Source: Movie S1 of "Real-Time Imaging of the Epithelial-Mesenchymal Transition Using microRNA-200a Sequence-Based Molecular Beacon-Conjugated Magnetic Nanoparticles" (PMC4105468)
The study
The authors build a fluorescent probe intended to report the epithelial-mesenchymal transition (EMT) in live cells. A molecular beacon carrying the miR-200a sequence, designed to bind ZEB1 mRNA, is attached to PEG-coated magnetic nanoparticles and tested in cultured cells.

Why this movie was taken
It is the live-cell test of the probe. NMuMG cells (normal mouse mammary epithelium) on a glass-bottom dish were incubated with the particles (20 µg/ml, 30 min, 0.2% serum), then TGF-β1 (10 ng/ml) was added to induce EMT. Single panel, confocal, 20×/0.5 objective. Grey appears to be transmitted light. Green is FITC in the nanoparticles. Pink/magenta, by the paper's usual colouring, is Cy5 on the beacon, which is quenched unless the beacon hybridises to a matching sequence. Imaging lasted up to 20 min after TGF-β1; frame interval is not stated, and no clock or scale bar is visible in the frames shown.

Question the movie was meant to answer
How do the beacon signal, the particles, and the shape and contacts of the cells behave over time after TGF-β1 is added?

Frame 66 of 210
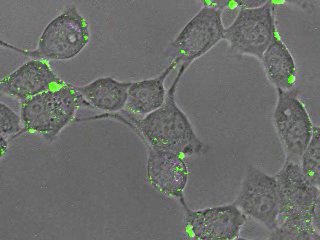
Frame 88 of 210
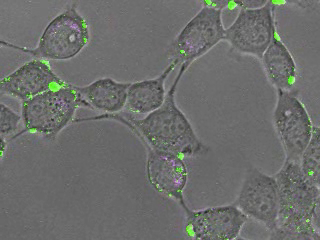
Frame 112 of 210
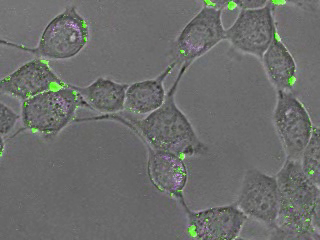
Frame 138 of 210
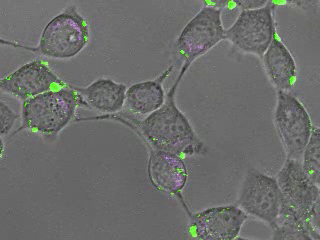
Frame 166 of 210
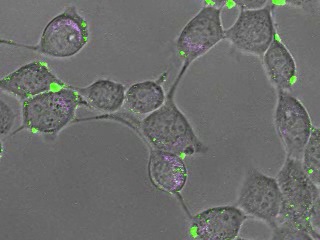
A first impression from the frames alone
Cy5 looks like a perinuclear mesh rather than FITC-like puncta, raising the possibility of released dye in mitochondria or another organelle. Seen: Cy5 fills a crescent in the isolated cell where FITC is sparse. In the heavily loaded cell it fills the spaces between dark granules rather than clearly tracing FITC puncta. The notes favour endosomes. Established: Cy5 is a lipophilic cyanine, often positively charged, and dye-labelled oligonucleotides or their degradation products can associate with mitochondria. Inference: cleavage could free Cy5 from both particle and quencher, giving a bright signal away from FITC without binding to ZEB1 mRNA. Resolution and video compression limit the shape reading, and 20 minutes may be short for this.

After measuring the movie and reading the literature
Probe's red glow appears apart from its particles
In these mammary cells the probe's far-red light comes up near the nucleus and partly apart from the green carrier particles, which fits the release the authors designed and reported; the movie is too coarse to say which part of the cell glows.

What this movie cannot test comes first. There is no organelle marker, no depolarisation, no separate colour channel and no live scrambled or no-TGF control, so neither the place nor the cause of the Cy5 signal can be shown.

The probe is a hairpin DNA carrying Cy5 and a quencher, tied to a FITC-containing magnetic particle through a disulphide. The first reader saw Cy5 light up as a crescent beside the nucleus rather than on the green particles, and asked whether freed dye might sit in mitochondria.

The signal is real: it rises about threefold across the field, while a blank region reads zero. Cells reach half their peak at different frames, 94 to 146 in five cells. Separation is narrower than described. Cy5 lies inside the late FITC in 2 of 4 cells measured, the isolated and top-middle ones, and outside it in the bottom and left cells. The display flatters separation, because green plus magenta turns white and the region does brighten.

Did Cy5 appear where particles had been? The evidence is weak and mixed. Early FITC exceeded a rotated-mask mean in 4 of 4 cells but significantly in none; raw coverage was higher in 3 of 5 cells and lower in 2, and pixelwise correlation was about zero in 5 of 5. FITC fell 42% across the field, but steadily from the first frames, before Cy5 rose, as bleaching would also give.

The 'mesh' does not survive. Simulated puncta and tubules could be separated under each fixed assumption, but the verdict on the real crescent ran from 0 to 1 as density, pixel size and compression were changed. Mitochondria cannot be read from shape.

The paper supplies an ordinary account. The disulphide exists to free the beacon. Figure S3, in fixed cells, shows scattered Cy5 at 15 minutes with particles at Rab7 sites, and its caption says the beacon has left the particle. Figure 5A arrows these same crescents. Its scrambled beacon stayed dark in fixed cells, which weighs against simple dye release. The minutes-scale onset sits awkwardly with its fixed series, dark at 0 h and weak at 2 h.

Beacon false positives from degradation are well reviewed, and accumulation of oligonucleotide probes at mitochondria is already published, though I saw only the citation. I put perinuclear endosomal release at about 0.55 and a non-endosomal organelle at about 0.15. Separation from FITC is in the source; the organelle remains untested.

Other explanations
1. Free Cy5 or fragments in mitochondria or another non-endosomal organelle (first reader; about 0.15). For: Cy5 apart from late FITC in the isolated and top-middle cells, near-zero pixelwise match to early FITC in 5 of 5, slow-changing pattern, ring-like Cy5 in Figure 3A at 12 h. Against: shape undecidable; Figure S3 Cy5 is specks, some beside Rab7; published mitochondrial accumulation of oligonucleotides is called slow in its title (Rhee and Bao, citation only); scrambled beacon gave no Cy5 in fixed cells. Untested: depolarisation, markers.
2. Authors' reading: released cytosolic beacon bound to ZEB1 mRNA (about 0.12 as main cause of this 20 min rise). For: scrambled control, Ago-2 proximity. Against: timing. Untested: live scrambled and no-TGF controls.
3. Laser-assisted endosome rupture as the trigger (about 0.13; may add to the best explanation). For: steady FITC fall of 42%; light-induced escape is known. Against: fluorescein was a poor trigger and simply bleached; Cy5 stays local. Untested: light dose.
4. Compression or merge artefact (about 0.05 for the Cy5 signal itself; substantial for the mesh look and apparent exclusion). Against for the signal: Figure 5A stills show the same crescents; blank box zero.

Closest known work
Nearest: PMC4105468 (source, opened): reports beacon release from the particle and scattered Cy5. Left over: the organelle and the trigger, neither shown by this movie.
PMC6270009 (opened, passages): lists degradation releasing free or short-oligo dye as a cause of beacon false positives, and cites Rhee and Bao 2010 on slow non-specific accumulation of oligonucleotide probes at mitochondria, the direct precedent for the proposed idea; the original was not found in searches 23 and 35 and not read.
PMC3502855 (opened, passages): beacon false positives through nucleases, protein binding and stem opening; general, not this probe.
PMC12203632 (opened, passages): dissociation and degradation of DNA from gold particles by lifetime imaging, over hours; different particle, slower.
PMC5766568 (opened, passages): irradiation moves TMR/AF555 PNA conjugates from endosomes to cytoplasm, fluorescein bleaches; different dyes.
PMC6172245 (not opened, abstract opening): beacon in gelatin nanospheres taken up by endocytosis.

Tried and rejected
FITC loss inside the Cy5 mask as proof of conversion: circular. Interior FITC loss against a constant rim in the isolated cell (716 to 205 against 2,042 to 2,050) as specific release: rejected, since in the bottom, top-middle and left cells rim FITC falls more than interior FITC (bottom 1,020 to 268 rim, 958 to 527 interior; left interior does not fall at all, 1,105 to 1,248) and bright rim clumps may be saturated. Pixelwise early FITC to late Cy5: about zero in 5 of 5. A first shape simulation without codec looked decisive; with codec and varied density the real-data verdict swung from 0 to 1 and it was dropped. Pixel size (0.38 or 0.25 um) is assumed. My first draft named only the bottom cell as reversed for radius; the left cell is reversed too.

